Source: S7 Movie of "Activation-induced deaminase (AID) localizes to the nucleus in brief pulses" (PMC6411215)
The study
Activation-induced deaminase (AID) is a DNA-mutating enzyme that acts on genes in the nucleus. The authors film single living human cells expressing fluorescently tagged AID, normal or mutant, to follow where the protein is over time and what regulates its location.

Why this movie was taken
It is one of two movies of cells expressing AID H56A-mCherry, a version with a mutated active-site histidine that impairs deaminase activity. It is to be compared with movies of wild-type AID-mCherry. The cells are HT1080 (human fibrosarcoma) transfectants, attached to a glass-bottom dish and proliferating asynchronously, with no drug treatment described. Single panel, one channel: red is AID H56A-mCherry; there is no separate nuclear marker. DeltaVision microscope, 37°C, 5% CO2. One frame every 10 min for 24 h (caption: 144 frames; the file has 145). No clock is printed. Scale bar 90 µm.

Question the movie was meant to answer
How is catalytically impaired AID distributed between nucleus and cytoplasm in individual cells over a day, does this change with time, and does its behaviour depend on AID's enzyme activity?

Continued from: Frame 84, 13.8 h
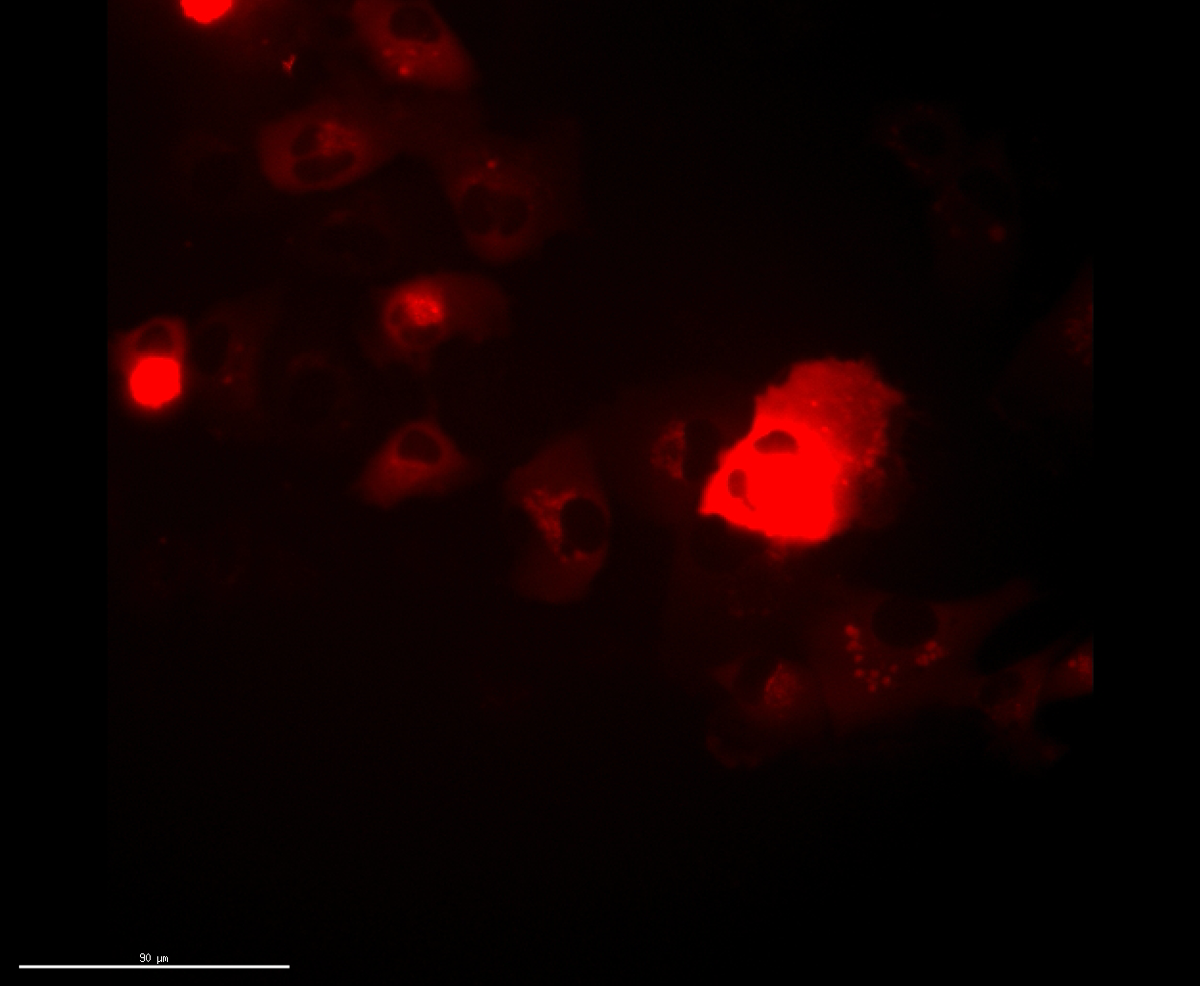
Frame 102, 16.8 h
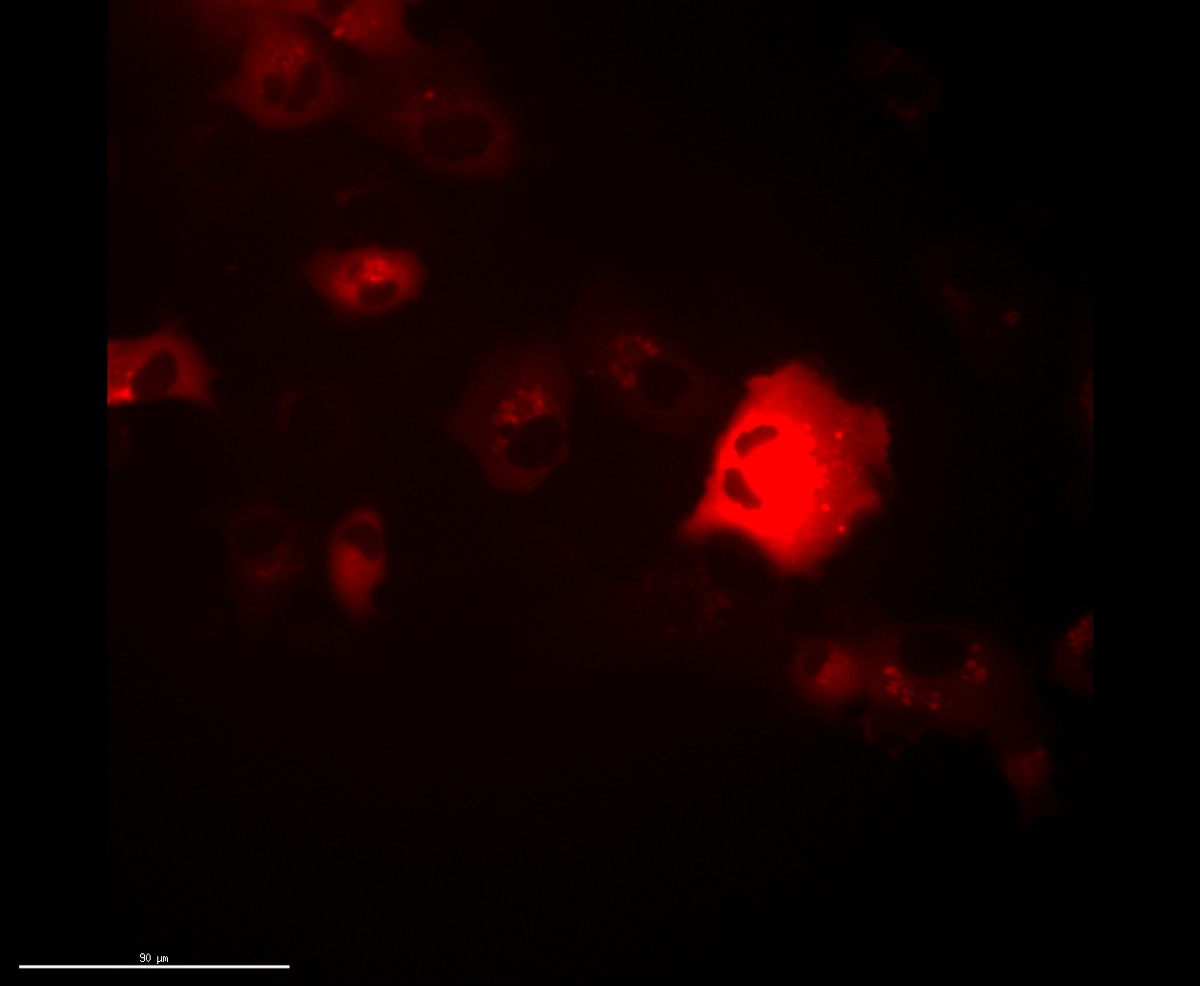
The second left-margin daughter finally respreads and rebuilds AID H56A exclusion, arguing against arrest or death. Still a saturated ball at 14.0 h, it spreads around a dark nucleus by 14.3 h, about 1.5 h after division. As it flattens, its cytoplasm comes much closer in brightness to its sister's, so the earlier mismatch was largely thickness, as expected for two daughters sharing one cytoplasm. Its nucleus stays dark until the cell drifts partly out of view, while its juxtanuclear puncta coalesce into a few large bodies, probably lysosomes or AID aggregates.

The top-margin ball leaves view after 14.8 h, its fate unresolved. The upper daughter of the second division now shows a small extra void beside its main nucleus, perhaps a micronucleus or nuclear lobe; both exclude AID. The brightest cell retracts its ragged lamella by about 15.3 h, then spreads a new punctate one; both nuclei change outline but stay dark. At lower right, the cell that recoiled earlier stretches out again and stays long until 16.5 h, then snaps back about 50 µm within 10 min, by 16.7 h, brightening as it compacts. Its nucleus is hidden at first but visible again by 16.8 h. No readable interphase nucleus fills with AID H56A.

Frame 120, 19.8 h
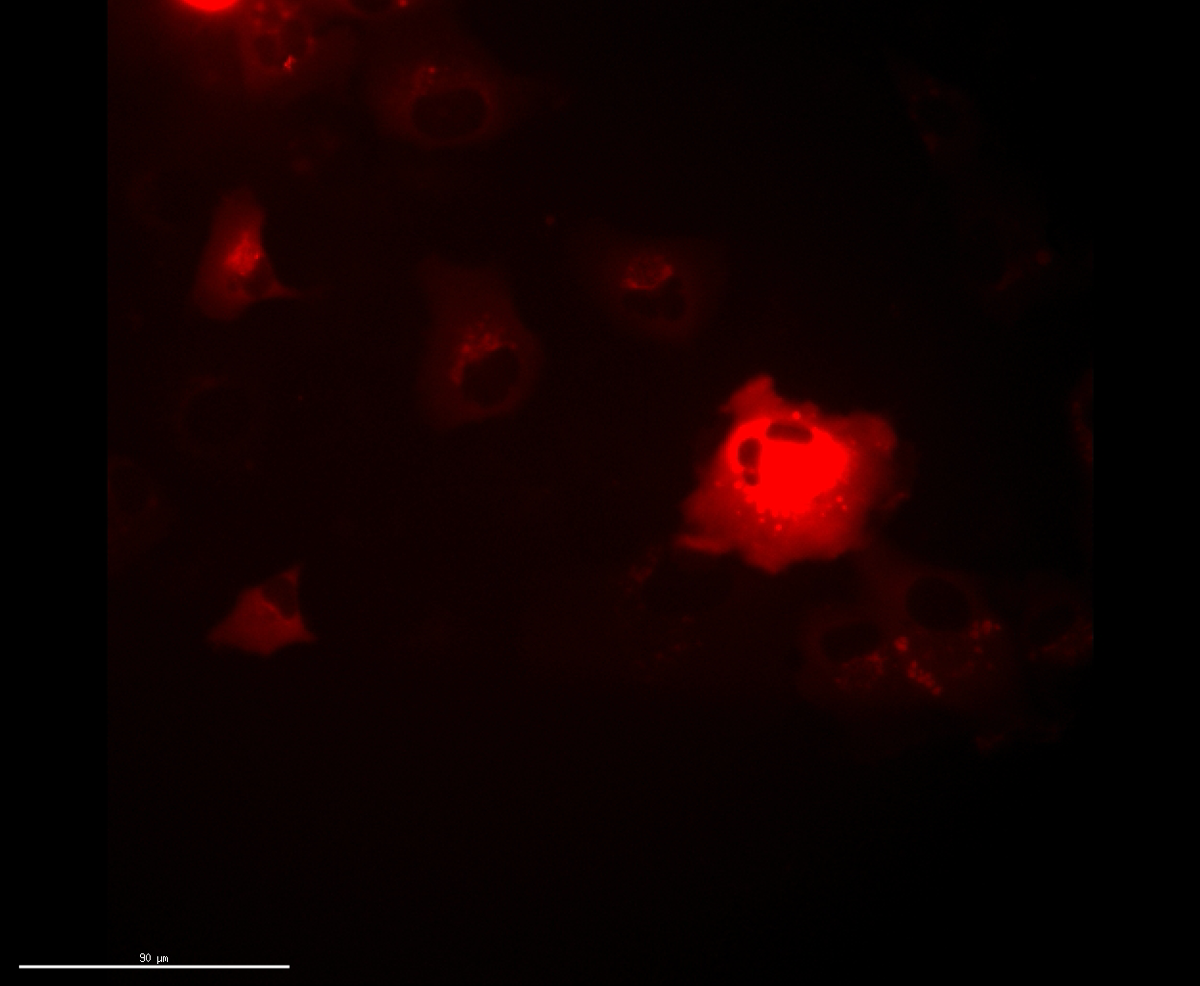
AID H56A-mCherry remains excluded from readable nuclei while cells reposition their contents. In the brightest cell, the paired nuclei rotate together by about 30° around the thick, saturated cell body, mostly between 17.8 and 18.8 h, as lamellae reshape around it. Both stay dark. Their coordinated rotation further supports one binucleate cell, perhaps turned by microtubule motors or actin flow. The lower nucleus appears split by 19.8 h, through lobing or overlying cytoplasm.

The compacted cell at lower right respreads by 17.3 h around a dark nucleus, then dims. This supports thickness as the cause of its earlier brightening.

Of the second division's daughters, about 9 h old, the lower keeps a dark nucleus as it changes shape. The upper gathers a bright perinuclear cluster beside its nucleus, which stays dark with a small extra void next to it until at least 19.3 h and is greyer by 19.8 h as the cell turns and narrows. Exclusion therefore persists there, and the separate small void fits a micronucleus or lobe that also keeps AID out.

A saturated cell persists at the top margin from 17.8 h, too cropped to distinguish mitosis from other rounding. No division is visible.

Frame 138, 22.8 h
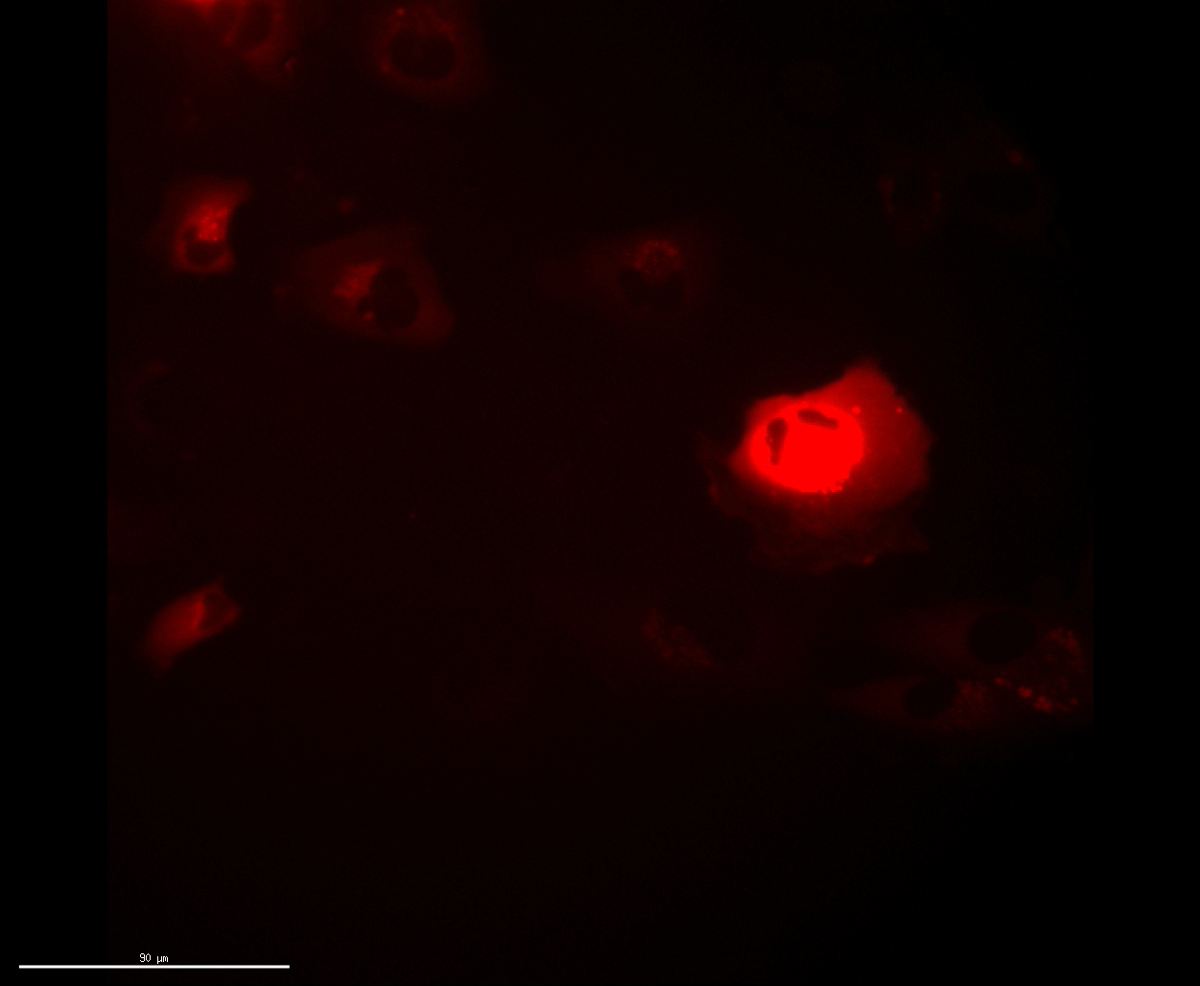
AID H56A-mCherry is still kept out of readable nuclei close to the end of the day. The upper daughter of the second division keeps a dark nucleus beside its perinuclear cluster throughout, greyer around 20 h and more clearly outlined from about 21.2 h as the cell rounds its lower edge; the small neighbouring void is seen until about 22 h. Its sister compacts and its nucleus turns greyer, probably because thicker cytoplasm lies over it, though some nuclear AID is possible.

The brightest cell gathers its cytoplasm into a smooth, thick oval while its lower lamella thins from about 21.3 h and a new one spreads on the opposite upper flank, so it is repolarising. Both nuclei stay dark but look narrower, perhaps squeezed or turned edge-on, or encroached on by saturated cytoplasm. The split nucleus becomes one elongated void, favouring lobing or overlap over fragmentation.

The cell between the daughters and the brightest cell migrates roughly 40 µm, its puncta beside a dark nucleus. No division is visible.

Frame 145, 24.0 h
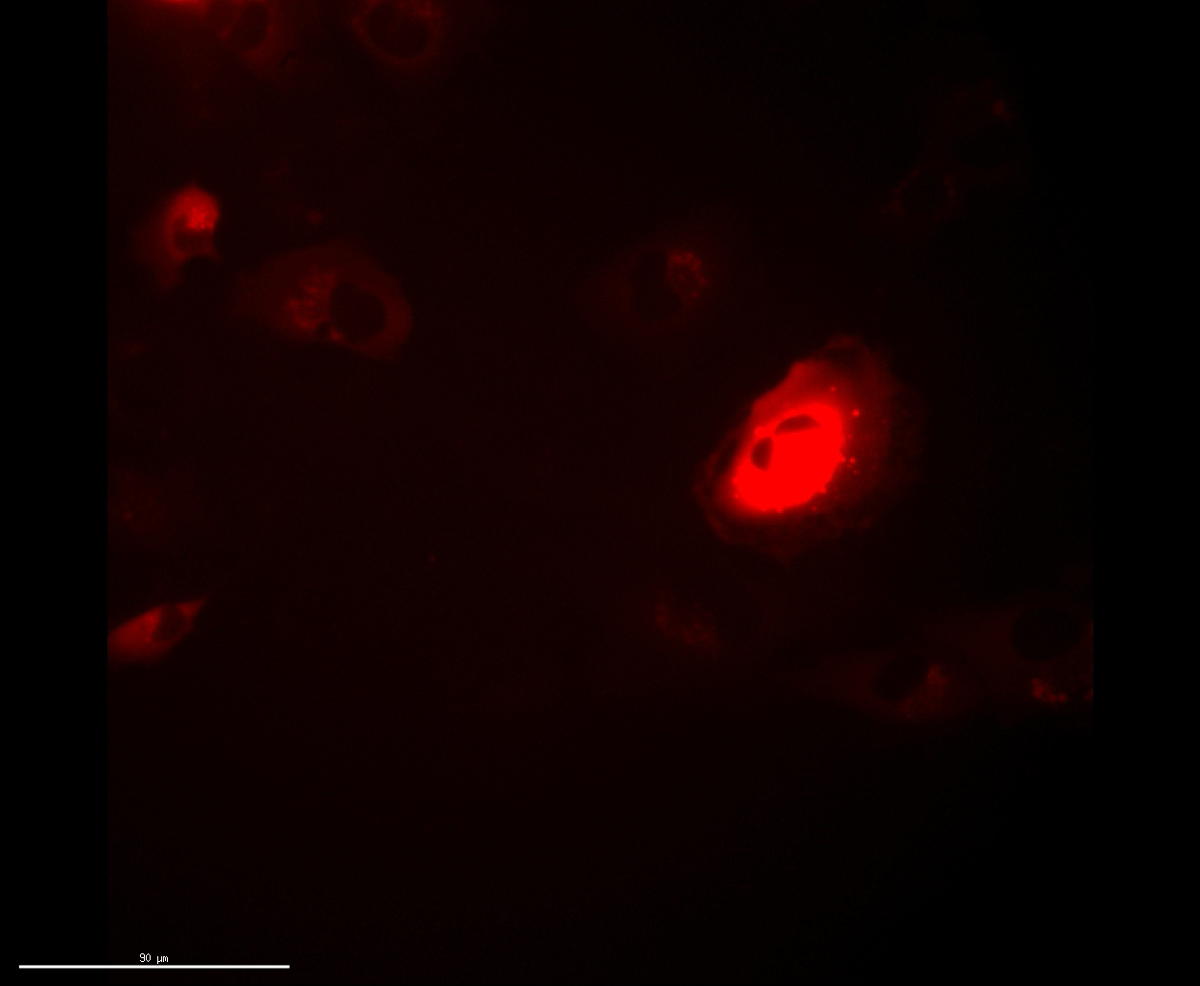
AID H56A-mCherry remains excluded from readable nuclei to the end. The brightest cell repolarises again: its upper flank, still spreading at 22.8 h, thins from 23.3 h, so that extension was short-lived. The cell body elongates, and a ruffled rim, probably actin-driven, sharpens at the opposite edge by 23.7 h. Its left nucleus rounds up while the upper becomes a curved void, probably through rotation or squeezing, and both stay dark. In the compact lower-left cell, the greyish nucleus darkens as the cell elongates, favouring overlying cytoplasm over lasting nuclear AID.

Across the day, interphase cells hold AID mainly in the cytoplasm. Exclusion lapses at mitotic entry, often before the cell is fully round, and returns within about half an hour of division in the daughters that respread promptly. One spread daughter also filled its nucleus briefly at 6.2 and 7.7 h and then cleared it, by a pulse of import or a leaking envelope. High catalytic activity therefore seems unnecessary for exclusion or its recovery, though equal behaviour needs matched wild-type cells. Pulses under 10 min and weak nuclear pools remain open.

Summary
AID H56A-mCherry stays mainly cytoplasmic in readable interphase cells for 24 h, from dim to very bright expression. Since AID is known to shuttle (PMC3852760), this probably reflects export, cytoplasmic retention and nuclear turnover keeping pace with import. Dark nuclei persist as cells migrate, recoil, repolarise and rotate their contents.

Exclusion lapses at mitotic entry, often before the cell is fully round. One clustered cell loses it at 1.8 h, is a ball by 2.2 h, and by 3.2 h has given two daughters with voids. Its neighbour loses its void by 9.3 h, rounds by 9.7 h, splits by 10.3 h, and both daughters show voids by 10.8 h. A top-margin cell loses its void at 10.5 h and splits at 11.3 h. A left-margin cell rounds at 11.3 h and probably divides near 12.8 h; one daughter has a void by about 13.5 h, the other only at 14.3 h. Envelope breakdown probably mixes AID through these cells.

One spread daughter also fills its nucleus abruptly at 6.2 h and again at 7.7 h, clearing over roughly 20 to 40 min each time. The brightest cell keeps two dark nuclei and is not seen to divide.

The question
Partly answered. Catalytically impaired AID is predominantly cytoplasmic at 0.0, 3.8, 8.7, 13.8 and 24.0 h, so exclusion does not require high deaminase activity. Distribution does change with time. The mitotic losses do not establish regulated nuclear entry. The best candidates for entry in interphase are 6.2 h and 7.7 h in the lower daughter of the first division: the nuclear-to-cytoplasmic ratio rises from about 0.55 to 0.9, and from about 0.65 to 1, within 10 to 30 min, while cell area, total signal and neighbouring nuclei barely change. In the wild-type movie, cells are also mainly nuclear-dark and a dividing cell's daughters show voids within about 30 min of splitting, so the two look alike in this respect. In the F193A movie, where the C-terminal export region is mutated, the signal is mainly nuclear, so the imaging can detect nuclear AID. Whether brief nuclear entry is as frequent in mutant and wild-type cells needs many more cells counted.

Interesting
1. The lower daughter's nucleus fills with AID at 6.2 h and 7.7 h and then clears. It may be a pulse of import over export, or rupture and resealing of the nuclear envelope, as occurs in other interphase cells (PMC8657813); the smooth nucleus turning wrinkled at 7.7 to 8.5 h suits rupture. I am fairly confident that nuclear signal rose, much less of the cause. An inert NLS reporter leaking out at the same moment would indicate rupture; its retention would indicate a pulse.

2. Nuclei are often abnormal. The first division's upper daughter shows two or three voids by 4.0 h, about five by 6.2 h and about three by 9.8 h; the second division's upper daughter has a small extra void from about 14.2 h; the brightest cell appears binucleate. Chromosome missegregation or failed cytokinesis could cause this. A pair of wild-type daughters also ends up sharing one outline with two nuclei, so a special effect of H56A is not needed. DNA and membrane markers, with mCherry-only cells, would test this.

3. Juxtanuclear puncta persist in many cells and coalesce into larger bodies in a left-margin daughter after 14.3 h. They may be lysosomes holding mCherry fragments, or AID aggregates. Their presence is certain, their identity unknown. LysoTracker, lysosomal inhibitors and AID antibody staining would help.

